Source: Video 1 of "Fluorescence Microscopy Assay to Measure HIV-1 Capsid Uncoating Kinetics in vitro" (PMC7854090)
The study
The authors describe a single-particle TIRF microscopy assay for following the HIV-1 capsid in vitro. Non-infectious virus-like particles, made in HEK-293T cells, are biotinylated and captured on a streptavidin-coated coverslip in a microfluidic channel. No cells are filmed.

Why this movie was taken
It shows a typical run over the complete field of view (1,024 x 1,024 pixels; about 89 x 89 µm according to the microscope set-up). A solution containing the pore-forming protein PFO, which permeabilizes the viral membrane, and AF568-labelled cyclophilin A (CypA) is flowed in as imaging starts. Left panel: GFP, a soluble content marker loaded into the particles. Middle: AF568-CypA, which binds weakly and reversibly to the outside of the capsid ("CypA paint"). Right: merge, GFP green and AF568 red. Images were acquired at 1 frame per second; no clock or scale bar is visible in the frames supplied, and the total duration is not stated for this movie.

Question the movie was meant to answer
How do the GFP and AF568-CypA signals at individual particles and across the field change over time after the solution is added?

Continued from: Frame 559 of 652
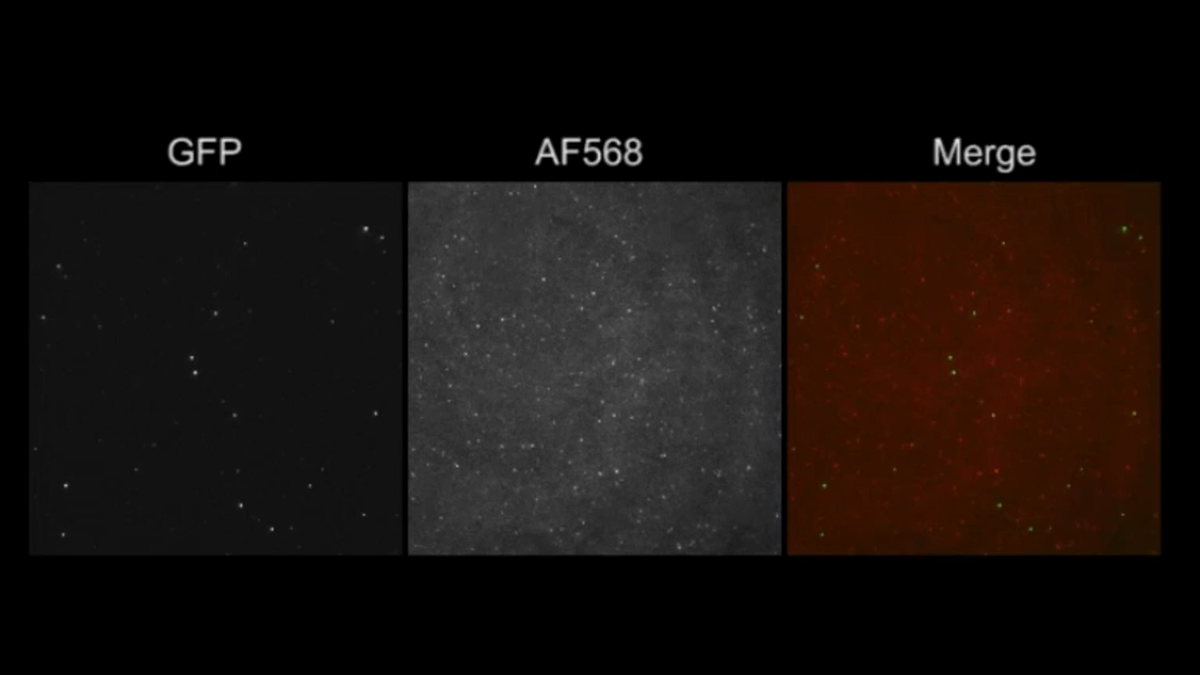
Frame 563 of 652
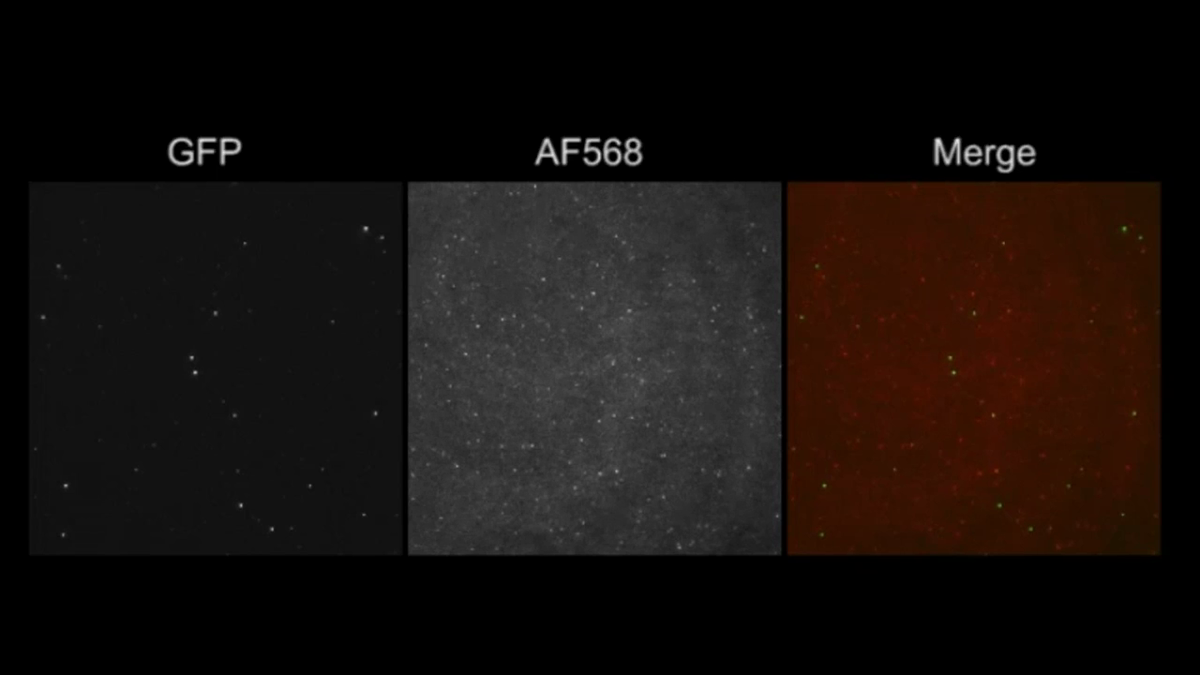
Neither the envelopes nor the capsids visibly change state in these four seconds. Every clearly bright GFP particle from the previous frame keeps its contents, so no new PFO opening is evident. That is unsurprising: of a couple of dozen clear GFP spots, only about fifteen are probably still sealed, and about a third were lost over the previous 80 seconds, so one opening or none is expected. The CypA-painted capsids stay at their sites above a level haze, and this adds no measurable lattice loss.

The particle just below the close pair near the middle of the field carries steady GFP and CypA together. It lost about two thirds of its GFP in one step near frame 375 and was painted at that moment, so it is most likely an opened envelope around a capsid that is still closed, with GFP trapped inside and CypA bound outside. A sealed particle too close to resolve could still contribute; later loss of GFP before CypA would favour the first reading.

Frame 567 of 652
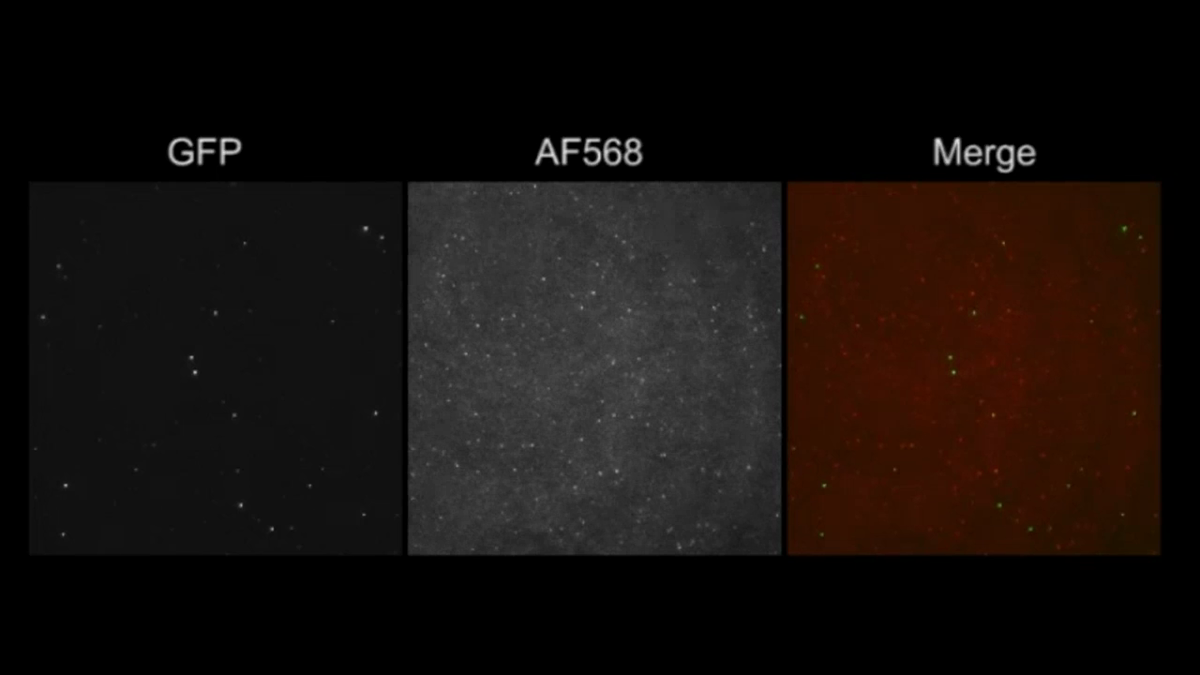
The system is again unchanged over these four seconds: no further envelope visibly opens and no capsid clearly loses its lattice. Every clearly bright GFP particle keeps its contents, including both members of the close central pair. At the recent fractional pace, about fifteen sealed survivors would yield only about one opening in fifteen to twenty seconds, so this pause does not mean PFO has stopped acting.

The CypA-painted capsids mostly hold their sites. Individual spots and the haze waver slightly from second to second without a consistent direction, as expected from noise and from small numbers of CypA molecules exchanging on each lattice. The decline in painted capsids is therefore too slow to register here.

The particle carrying both GFP and CypA below the central pair keeps both signals. That still fits a closed capsid with trapped GFP, but does not exclude an unresolved sealed neighbour.

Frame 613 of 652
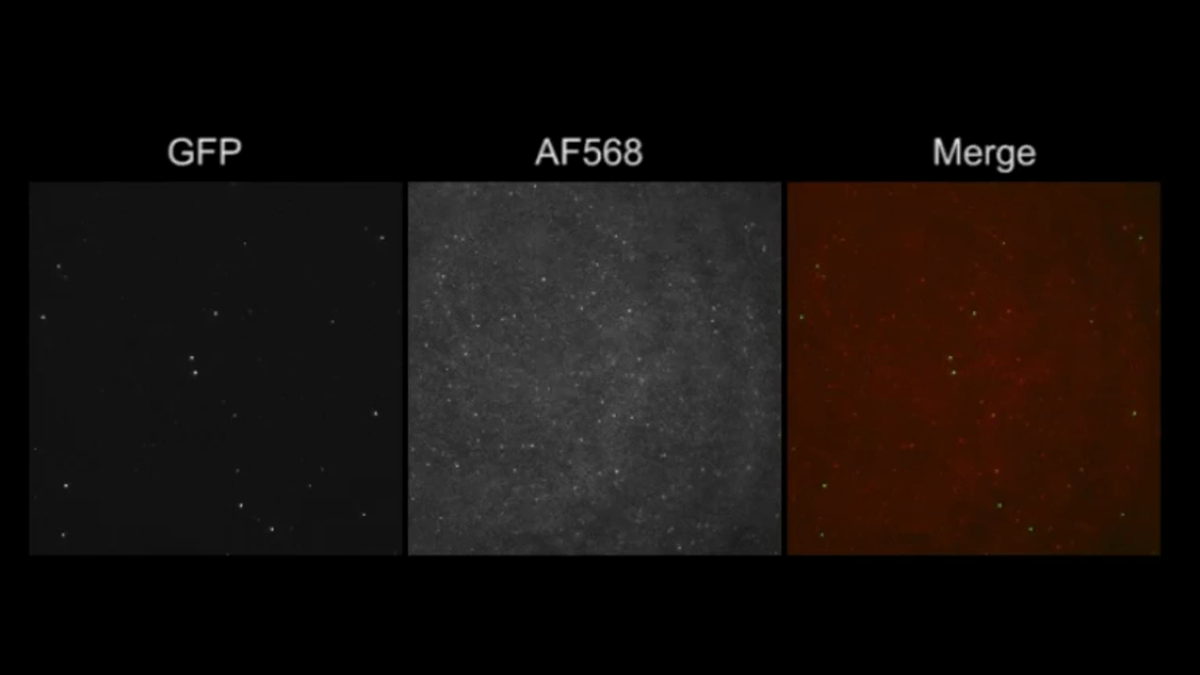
PFO opens one of the last sealed envelopes. The bright particle near the upper right of the field holds its GFP through frame 573, has lost nearly all of it by 575 and stays very faint, while its close neighbour remains bright. A CypA spot appears at its site within a few seconds, so the pore has also admitted CypA to a capsid, which may be holding the faint GFP that remains. The central pair keeps its contents, so pore completion is still independent between particles.

The particle below that pair, carrying both GFP and CypA, now behaves differently. Its GFP holds through about frame 598, is weaker by 601 and stays weak at 613, while its CypA is unchanged. This could be a capsid beginning to lose trapped GFP before its lattice. The GFP loss is only partial, though, and an unresolved sealed neighbour opening is still possible.

CypA spots elsewhere continue to thin out and dim, consistent with scattered lattice loss exceeding new exposure. The haze and the GFP of the sealed particles stay nearly constant, so a change in supply or focus is unlikely to explain the dimming.

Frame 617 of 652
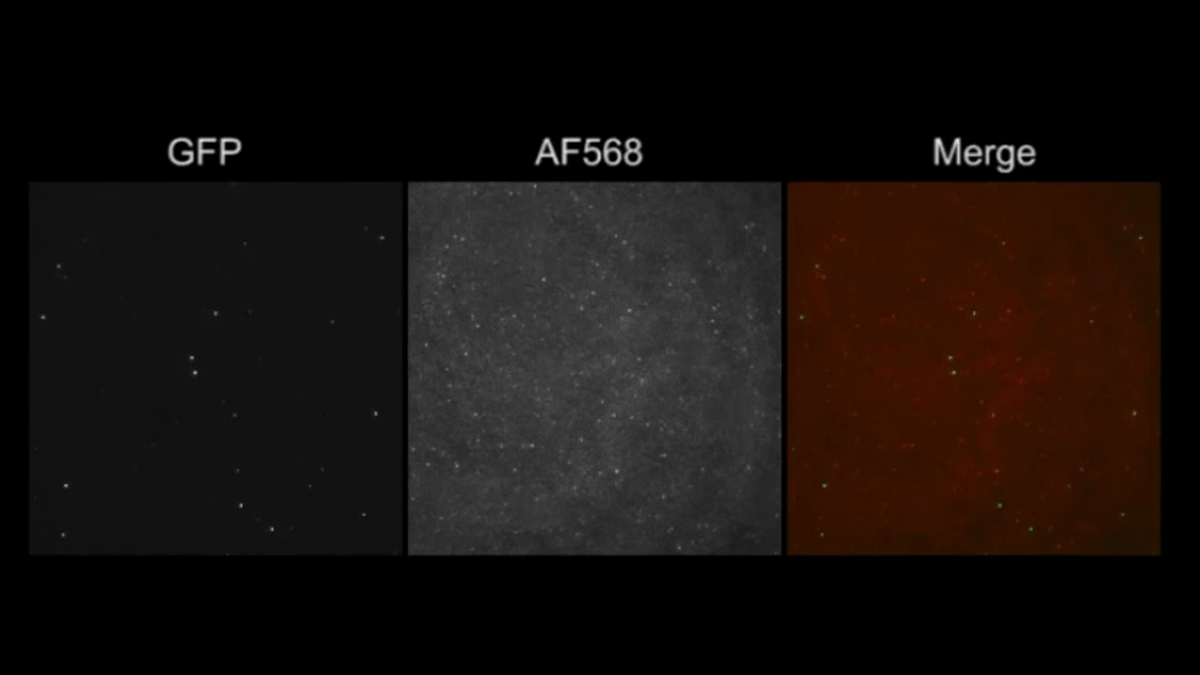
Nothing visibly changes state in these four seconds. Each remaining bright particle keeps its GFP, including both members of the central pair. With so few sealed envelopes left, a pause this short is expected even if PFO is still acting. The painted capsids mostly keep their sites, and the CypA spots only waver from second to second, so no individual lattice loss can be claimed.

The particle below the central pair holds its reduced GFP and its CypA spot, so its earlier dimming was a lasting change. Neither the remaining GFP nor the undiminished CypA is what a fully opened capsid should leave: it should release its trapped GFP almost completely and then shed lattice. An unresolved neighbour could supply what remains. Alternatively, an adjacent sealed particle may have lost its outer GFP while its closed capsid kept a small share. Capsid opening remains possible, but the signals at this site do not establish it.

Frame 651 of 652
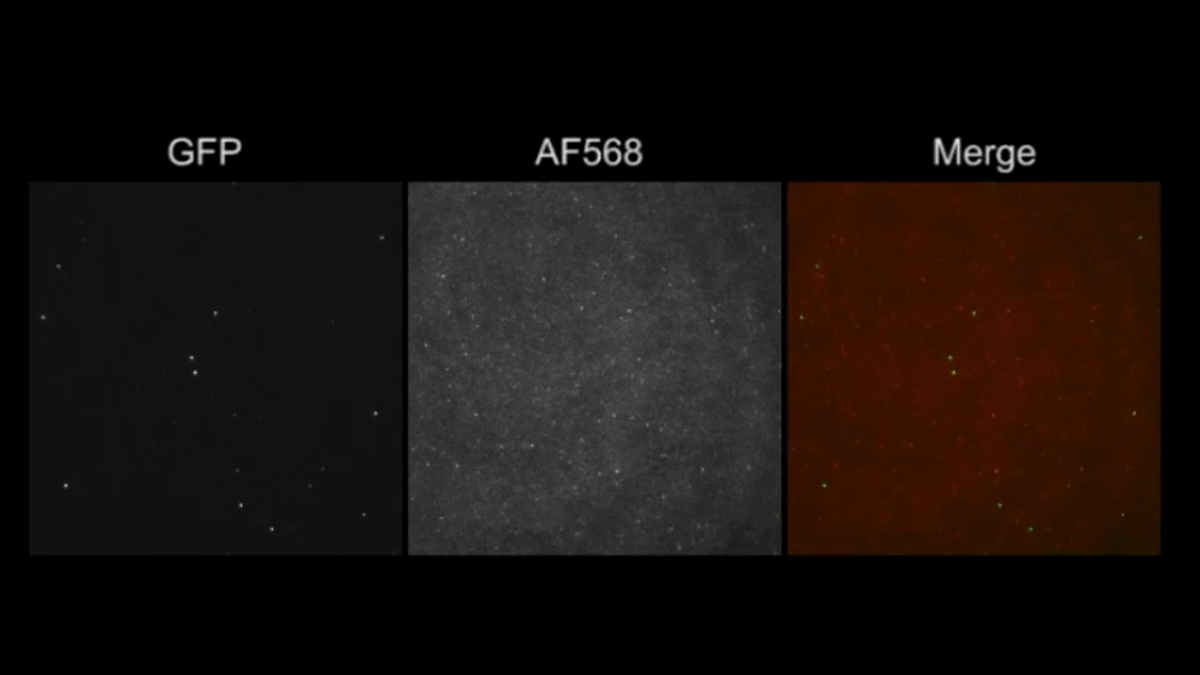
The capsids end the run still losing CA lattice, while few sealed particles remain for PFO to open. CypA paint dims slightly further over a steady haze, though a minority of capsids keep their sites. One particle near the lower left holds its GFP until about frame 625 and is dark by 627, leaving no CypA spot. About a dozen particles, including the central pair, still hold bright GFP and are probably still sealed.

A faint particle toward the upper middle carries GFP and CypA together at frame 617. Its GFP, already weakened, is nearly gone by about 629 while its CypA is unchanged; the CypA then roughly halves between about 639 and 649. That order fits a closed capsid opening, releasing trapped GFP and then losing lattice. The particle below the central pair also weakens in GFP, but its CypA does not fall, so capsid opening there stays unproven. One particle toward the lower right breaks the usual pattern: its GFP has faded slowly over about two minutes instead of stepping down, and CypA becomes clear only now. A slow leak is one guess.

Overall, GFP falls particle by particle throughout, whereas CypA rises, holds and then declines as exposure of new capsids slows and scattered disassembly continues.

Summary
Each tethered particle is an HIV-like envelope around a CA capsid, filled with GFP. PFO pores release GFP lying outside the capsid and admit AF568-CypA, which rapidly exchanges on exposed CA and so reports remaining lattice. Free CypA arrives by frame 3 (about 2 s), while envelopes still hold GFP. The first envelopes open from about frame 17, and the first painted capsids stand out around frames 23–25. Envelopes open singly, each within about two seconds, without synchrony between neighbours. The pace rises over the first minute, then runs at about 45–50% of sealed particles per 80 s until about frame 395 (6.5 min), and slows afterwards. About 500 bright GFP particles become a few dozen by frame 395 and about a dozen by frame 651 (about 11 min). Painted capsids increase through frame 231, rise modestly to a plateau at frames 313–395, then fall to just over half of that number by the end. Exposure of new capsids dwindles while capsids exposed earlier open and shed CA.

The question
The movie answers the field-wide part clearly. GFP falls particle by particle throughout (frames 1, 149, 395, 651). CypA first appears as haze, then as spots that increase (149, 231), plateau (313–395) and decline (477–651). At single particles, the GFP step and the gain of CypA coincide within seconds in about three quarters of well-separated particles; one clear case is at about frame 511. Roughly a quarter to a third keep a faint GFP remnant, nearly always painted. CypA stays steady while the remnant lasts and typically falls over the next 100 s or so once it is lost, as in the particle whose GFP is gone by 629 and whose CypA halves by 649. This order, envelope opening, then capsid opening, then lattice loss, agrees with earlier single-particle work (PMC6039174). Unresolved neighbours still limit some individual cases, such as the particle below the central pair.

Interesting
1. Sealed particles disappear at a nearly constant fractional pace between about 1 and 6.5 min, even in shared fluid. After an initial lag, envelope opening may therefore have one dominant chance step, probably pore assembly or insertion. The later slowing, with only two or so abrupt openings among about a dozen survivors in the last 90 s, suggests resistant particles or waning PFO, but numbers are small. Moderate confidence. Test: fit opening-time distributions while varying PFO dose and membrane cholesterol.

2. Some particles fall from bright to faint and stay faint for minutes, with a median near 3.5 min. GFP trapped in closed capsids fits, because CypA holds steady until that GFP goes and declines afterwards; unresolved neighbours or incomplete release could mimic single cases. High confidence for the group, low to moderate for individuals. Test: a capsid-stabilizing ligand such as IP6 should prolong the faint state, while an unstable CA mutant should shorten it.

3. Among painted particles that keep no GFP, about half lose most of their CypA within 90 s, but about 40% keep most of it. In earlier work such leaky capsids typically lost their paint with a half-life of 14–25 s (PMC6039174), so the persistent group is notable: perhaps lattices with a small, stable defect, or trapped GFP too dim to see. High confidence in the two behaviours, low in the cause. Test: align CypA traces to each GFP release, compare lifetimes with and without stabilizer, and image the same capsids by correlative electron microscopy.

